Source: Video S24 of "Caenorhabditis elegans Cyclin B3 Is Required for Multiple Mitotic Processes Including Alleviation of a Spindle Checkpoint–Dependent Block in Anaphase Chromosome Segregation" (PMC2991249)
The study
The authors deplete proteins by feeding worms bacteria that express double-stranded RNA, then film one-cell embryos cut from these worms through the first mitosis. They ask what CYB-3 does in cell division, and how it relates to the spindle assembly checkpoint and to the minus-end directed microtubule motor dynein.

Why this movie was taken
It is a comparison condition for embryos depleted of CYB-3 alone or of CYB-3 and MDF-1 together. The mother (strain OD203) was fed mdf-1 RNAi bacteria mixed with control (empty vector) bacteria. MDF-1 is the worm Mad1, a spindle checkpoint protein. Green is GFP::DHC-1, the tagged dynein heavy chain. The strain also carries mCherry::histone H2B, which marks chromosomes, but only green is visible in the frames supplied. Single panel, spinning disk confocal, 60x lens. The methods give 30 s between images and 1 µm Z-sections for live imaging; 11 frames, played at 2.5 frames/s. No clock or scale bar is visible in the frames supplied.

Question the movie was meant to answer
Where is dynein heavy chain in a one-cell embryo depleted of MDF-1, and does its location change during the first mitosis?

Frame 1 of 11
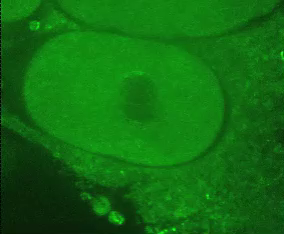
This is a one-cell *C. elegans* embryo, lying against neighbouring embryos and maternal tissue. Normally, the egg and sperm pronuclei meet, then move to the cell centre and rotate with their two centrosomes until these lie along the long axis. The nuclear envelopes then break down and microtubules capture the kinetochores. Dynein, a minus-end directed motor, helps at each step: from the nuclear envelope and cortex it moves pronuclei and centrosomes, and at kinetochores it contributes to chromosome attachment and carries checkpoint proteins away. MDF-1 (Mad1) lets unattached kinetochores delay anaphase. The experiment asks where dynein heavy chain goes when MDF-1 is depleted, as a comparison for embryos lacking CYB-3.

The embryo appears to be in prophase, before envelope breakdown. GFP::DHC-1 fills the cytoplasm almost evenly but is largely kept out of a central nuclear region, so the envelope is still a barrier to this very large motor complex. That region is elongated across the embryo's long axis, probably because two pronuclei lie side by side after centration and rotation, though the boundary between them is not clear. A thin arc of dynein lines one end of it, consistent with motor docked on the envelope. No spindle, kinetochore or distinct centrosomal dynein is evident, and chromosomes cannot be seen without the histone signal.

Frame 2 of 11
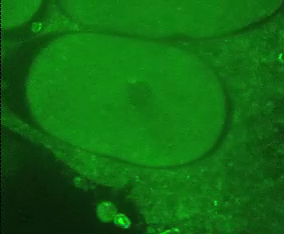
The nuclear region is losing its exclusion of dynein, probably because the pronuclear envelopes are becoming permeable as the embryo approaches or enters nuclear envelope breakdown. The two halves differ: next to the surviving envelope spot dynein is still about an eighth below the cytoplasm, while the far half has nearly filled in, so one pronucleus may be losing its barrier slightly before the other. In worm embryos the nuclear pores and lamina come apart gradually, so a complex as large as dynein can enter before the envelope has fully gone. Entry would give the motor access to kinetochores.

A change of focus could contribute, but the histone signal recorded from this same embryo still shows both chromosome sets in view, the nearer one now more tightly gathered. The arc at the envelope has shortened to a small patch, probably remaining envelope-bound motor. It lies at the side of the pronuclear pair, not on the embryo's long axis where the centrosomes would sit after rotation, so a centrosome is less likely. No dynein has visibly gathered on kinetochores or a spindle yet.

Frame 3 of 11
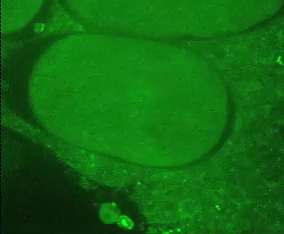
The nuclear compartment no longer excludes dynein, so the embryo has passed the point where its envelopes can hold back so large a complex and is probably in prometaphase. The dynein-poor patch of the last frame has reversed: GFP::DHC-1 there is now about a tenth brighter than the cytoplasm, most clearly in the half that stayed dark longer. An excess cannot come from diffusion alone, so something has begun to retain the motor, perhaps the first spindle microtubules or kinetochores. The histone signal recorded from this same embryo shows the two chromosome sets drawing together into a short, still ragged column across the long axis. That supports breakdown over a focus change as the reason exclusion was lost.

The dynein spot at the envelope has faded, as expected if its docking membrane is being dismantled. There are still no kinetochore lines, spindle poles or clear cortical enrichment. A faint dimmer zone beside the old nuclear region is too vague to identify.

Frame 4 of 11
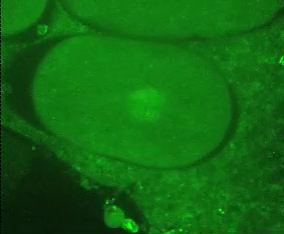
Dynein is now concentrating around chromosomes that have already lined up, so the embryo has reached, or nearly reached, metaphase. The histone signal recorded from this same embryo has gone in one interval (about 30 s by the methods) from a ragged column to one narrow plate across the long axis. Over the same interval GFP::DHC-1 rose from about a tenth to about a third above cytoplasm in a distinct central patch. Diffusion could only equalise the two compartments, so the motor is being retained. In other work on this embryo, dynein showed no bulk accumulation here when microtubules were depolymerised and gathered only late at chromosomes, so spindle microtubules probably hold most of it and kinetochores some (PMC9273622).

The patch has two blurred lobes stacked across the long axis. These cannot be two unmerged chromosome sets, because the plate is already single, but they may reflect where each pronucleus contributed. No sharp kinetochore lines, poles or cortical enrichment are resolved. If the depletion worked, dynein can gather here with little MDF-1.

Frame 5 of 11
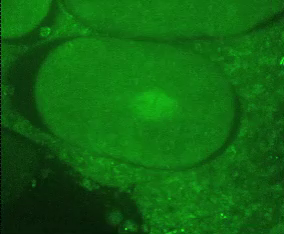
The embryo is in metaphase, and dynein's central domain has taken on the shape of the bipolar spindle. GFP::DHC-1 now forms a single oval, about a fifth longer along the long axis than one interval ago and about as wide, with its excess near its highest at more than a third above cytoplasm. This shape supports retention on spindle microtubules over a residue of the old nuclear space. The histone signal recorded from this same embryo shows one tight, slightly tilted plate across the middle of the oval.

Dynein dips slightly at that plate and is brightest just to either side. This fits the motor sitting on the spindle halves, with chromatin itself taking up little, and motor on the kinetochore faces could add to the shoulders, but they are too blurred to call kinetochore lines. The plate has also moved a few percent of the embryo's length toward one end. Worm spindles are known to shift toward the posterior around this stage, so that end is probably posterior. No poles or cortical dynein are resolved.

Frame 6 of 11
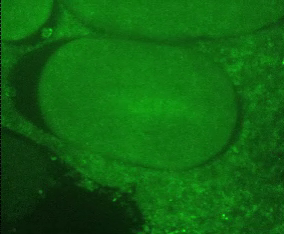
Anaphase has begun, and dynein is spreading out along the lengthening spindle and becoming less concentrated. The histone signal recorded from this same embryo shows the metaphase plate split into two parallel plates, about 7% of the embryo's length apart, so onset fell within the last interval. In GFP::DHC-1 the compact oval has become a band about 1.7 times longer along the long axis, slightly narrower, with its excess over cytoplasm cut by roughly two-fifths. A lengthening spindle would spread the motor out. In other work, dynein also leaves kinetochores once microtubules attach properly, carrying itself and checkpoint proteins poleward, and such release could contribute here. If so, it does not need normal MDF-1 levels, provided the depletion worked.

Dynein dips slightly where each chromosome plate lies, so the motor is on the spindle around the chromatin more than on it. Both plates stay sharp, so loss of focus is an unlikely cause of the dimming. Distinct poles and cortical enrichment have not appeared.

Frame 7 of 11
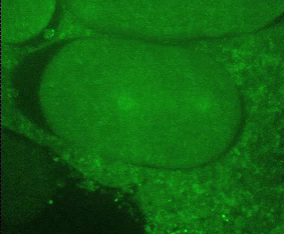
The spindle is elongating in anaphase, and dynein now marks its two poles instead of its middle. GFP::DHC-1 has left the central band of the last frame, leaving only faint haze, and forms two diffuse foci nearly two-fifths of the embryo's length apart on the long axis. The histone signal recorded from this same embryo shows the two chromosome plates between these foci, now about twice as far apart as one interval ago. Dynein therefore lies poleward of the chromosomes, not on them.

Microtubule minus ends gather at centrosomes, so the motor may have walked there from spindle and kinetochores, or been recruited from the cytoplasm. Release of central dynein therefore does not appear blocked by MDF-1 depletion, if it worked.

The pole pair sits off-centre by about a tenth of the embryo's length, strengthening the earlier hint of displacement toward one end, probably the posterior. In other work, cortical dynein pulls on astral microtubules to do this, but no cortical enrichment shows here. The foci differ in brightness, perhaps because of focus.

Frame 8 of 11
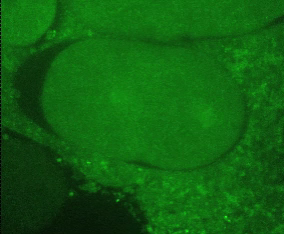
The spindle is probably in mid-to-late anaphase, with cortical pulling now spreading and swinging its poles. The two dynein-marked poles have moved apart, from just under two-fifths to somewhat over two-fifths of the embryo's length, and their axis has tilted. Most of the tilt comes from the pole nearer the embryo's end, which moved sideways. This supports the earlier anaphase reading and suggests that end is posterior: in other work, stronger posterior pulling by cortical dynein makes that pole rock, though one tilt in one interval cannot show an oscillation.

Dynein at this pole has also changed from a compact focus to a patch stretched across the spindle axis. Posterior centrosomes are known to flatten this way as cortical forces pull their material apart, so this is a plausible cause. The opposite focus is fainter and more diffuse, perhaps partly from focus.

The faint central haze has gone, so dynein is not detectably retained mid-spindle. Neither cortical enrichment nor a cleavage furrow is clear.

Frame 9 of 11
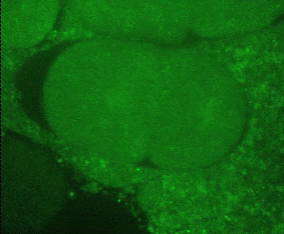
The embryo has begun cytokinesis. A sharp furrow has cut into one side between the two dynein-marked poles, where the surface was smooth one interval ago, while the opposite side shows at most a shallow dip. Worm zygotes often furrow unevenly, but the neighbouring embryo may also be shaping that far side. In other work, signals from the spindle midzone and asters activate RhoA, which drives actomyosin contraction at the equator. The furrow therefore supports the anaphase reading and places the cell in late anaphase or early telophase, leaving mitosis with MDF-1 depleted, if the RNAi worked.

The poles have separated slightly further, to nearly half the embryo's length, and their axis has partly swung back. That return fits posterior rocking but is still too little to prove oscillation. Dynein at the presumed posterior pole is now a thinner, fainter plate across the axis, as expected if cortical pulling continues to flatten the centrosome. The anterior focus is a diffuse haze. Dynein is not visibly enriched at the furrow or mid-spindle.

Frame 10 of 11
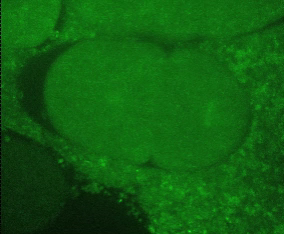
The cytokinetic ring is now furrowing from both sides, and the embryo is in telophase. A clear, narrow furrow has formed on the side that showed at most a dip one interval ago, while the first furrow has not measurably deepened. The late side therefore lagged rather than failed.

A line joining the two furrows crosses the pole-to-pole axis at nearly a right angle, close to its midpoint. This fits the rule known from other work that the spindle midzone and asters position the contractile ring. The cut lies slightly nearer the presumed posterior end, so it would make a larger anterior cell (AB) and a smaller posterior one (P1), supporting that polarity.

The poles have barely separated further, suggesting that elongation is slowing. Dynein at the posterior pole remains a thin plate, consistent with a flattened centrosome. It is not motor on a re-forming nuclear envelope: the histone signal recorded from this same embryo puts the posterior chromosomes more than a tenth of the embryo's length away, toward the midzone, and dimming as if decondensing. The anterior focus is nearly lost in the cytoplasm. Dynein is not visibly enriched at the furrows or midzone.

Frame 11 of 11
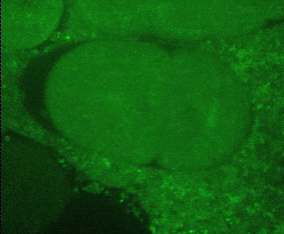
The embryo is still in telophase with cytokinesis under way, and its daughter nuclei are re-forming. The histone signal recorded from this same embryo shows both chromosome masses larger, rounder and dimmer than one interval ago, as chromatin decondenses. Faint dim areas in GFP::DHC-1 coincide with them, 6–8% below their surroundings, so dynein is probably beginning to be excluded again by new envelopes. The two furrows face each other but have hardly deepened. The movie ends before abscission or even full ingression, so completion of division is not shown.

Dynein still forms a thin plate across the axis at the presumed posterior pole, clearer but no longer than before, which fits a flattened centrosome. The poles and the two nuclei have each moved apart by another 1–2% of the embryo's length, so elongation has slowed without clearly ending. The anterior focus remains a faint haze.

Across the movie, dynein moved from nuclear exclusion to the spindle region and then to the poles. If the RNAi worked, that redistribution and mitotic exit do not need normal MDF-1 levels; distinct kinetochore dynein was never resolved.

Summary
Dynein, a minus-end directed motor, works at different sites as the zygote builds and uses its first spindle. Times assume 30 s per frame; chromosome stages come from the histone signal recorded from this same embryo (companion Video S25). At 0 s (frame 1), late prophase, GFP::DHC-1 filled the cytoplasm, lined part of the envelope and was kept out of the pronuclei. Exclusion weakened by 30 s and had reversed to a slight excess by 60 s, as the two chromosome sets came together. By 90 s (frame 4) the chromosomes formed one plate and dynein around them stood about a third above cytoplasm, so something was retaining it. This domain was spindle-shaped at 120 s, in metaphase. By 150 s (frame 6) the chromosomes had split and the dynein domain was longer and fainter. By 180 s dynein marked two poles outside the separating chromosomes. The poles moved apart and their axis tilted, probably through cortical pulling, which is known to use dynein in this embryo. One furrow appeared by 240 s (frame 9) and a second opposite it by 270 s. At 300 s cytokinesis was incomplete, with dynein plate-like at the presumed posterior pole and slightly depleted from the re-forming nuclei.

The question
The movie largely answers this. In the mdf-1 RNAi embryo, dynein's location does change: mostly cytoplasmic with some at the envelope (frame 1), concentrated in the spindle region through metaphase (frames 4–5), spread and fading there at anaphase onset (frame 6), then at the poles (frames 7–11). Dynein therefore gathers on the spindle region and leaves it, and the embryo separates its chromosomes and furrows, without normal MDF-1 if the RNAi worked. The roughly 2 minutes from loss of nuclear exclusion to anaphase resembles the 132 s reported from envelope breakdown to anaphase in normal embryos (PMC3411242). Persistent mid-spindle dynein was not seen. Kinetochore binding or release is not shown: dynein dipped at the chromosome plate with brighter shoulders, but no distinct kinetochore lines were resolved. Cortical enrichment was never clear. Depletion is not verified. The control embryo of the same strain (Video S20) passes through the same sequence with a similar peak excess, so no obvious effect of mdf-1 RNAi on dynein's location appears, though that compares one embryo with one. CYB-3-depleted embryos are not shown here.

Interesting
1. Dynein differs between poles: a flattened plate at the presumed posterior pole and a faint haze at the other (frames 9–11). Known work explains the shape: the posterior centrosome's material spreads mainly along the embryo's short axis, the anterior more evenly, and the stretched material rounds up when microtubules are lost (PMC5829501). Whether dynein merely rides on that material is open (moderate confidence). Full Z-stacks of dynein with a centrosome marker, with and without GPR-1/2 depletion, would test this.

2. Dynein rose above cytoplasmic level across the former nuclear region within about a minute of exclusion weakening (frames 3–4), before a clear spindle shape. In other work, dynein, unlike some of its regulators, showed no bulk accumulation there without microtubules, only late signal at chromosomes (PMC9273622). Spindle microtubules are therefore the likely anchor, with a kinetochore share unknown. The excess is certain, the cause here is inferred. Depolymerising microtubules in mdf-1 RNAi embryos, or depleting kinetochore dynein recruiters such as SPDL-1, would separate the shares.

3. One furrow appeared about one interval before its partner (frame 9 versus later frames). Unilateral furrowing is normal in this zygote and depends on anillin (PMC12013513), so no effect of the RNAi need be invoked, though pressure from the neighbouring embryo could choose the side. The lag is clear, its cause here is not (low confidence). Isolated embryos imaged end-on with a myosin marker would test it.

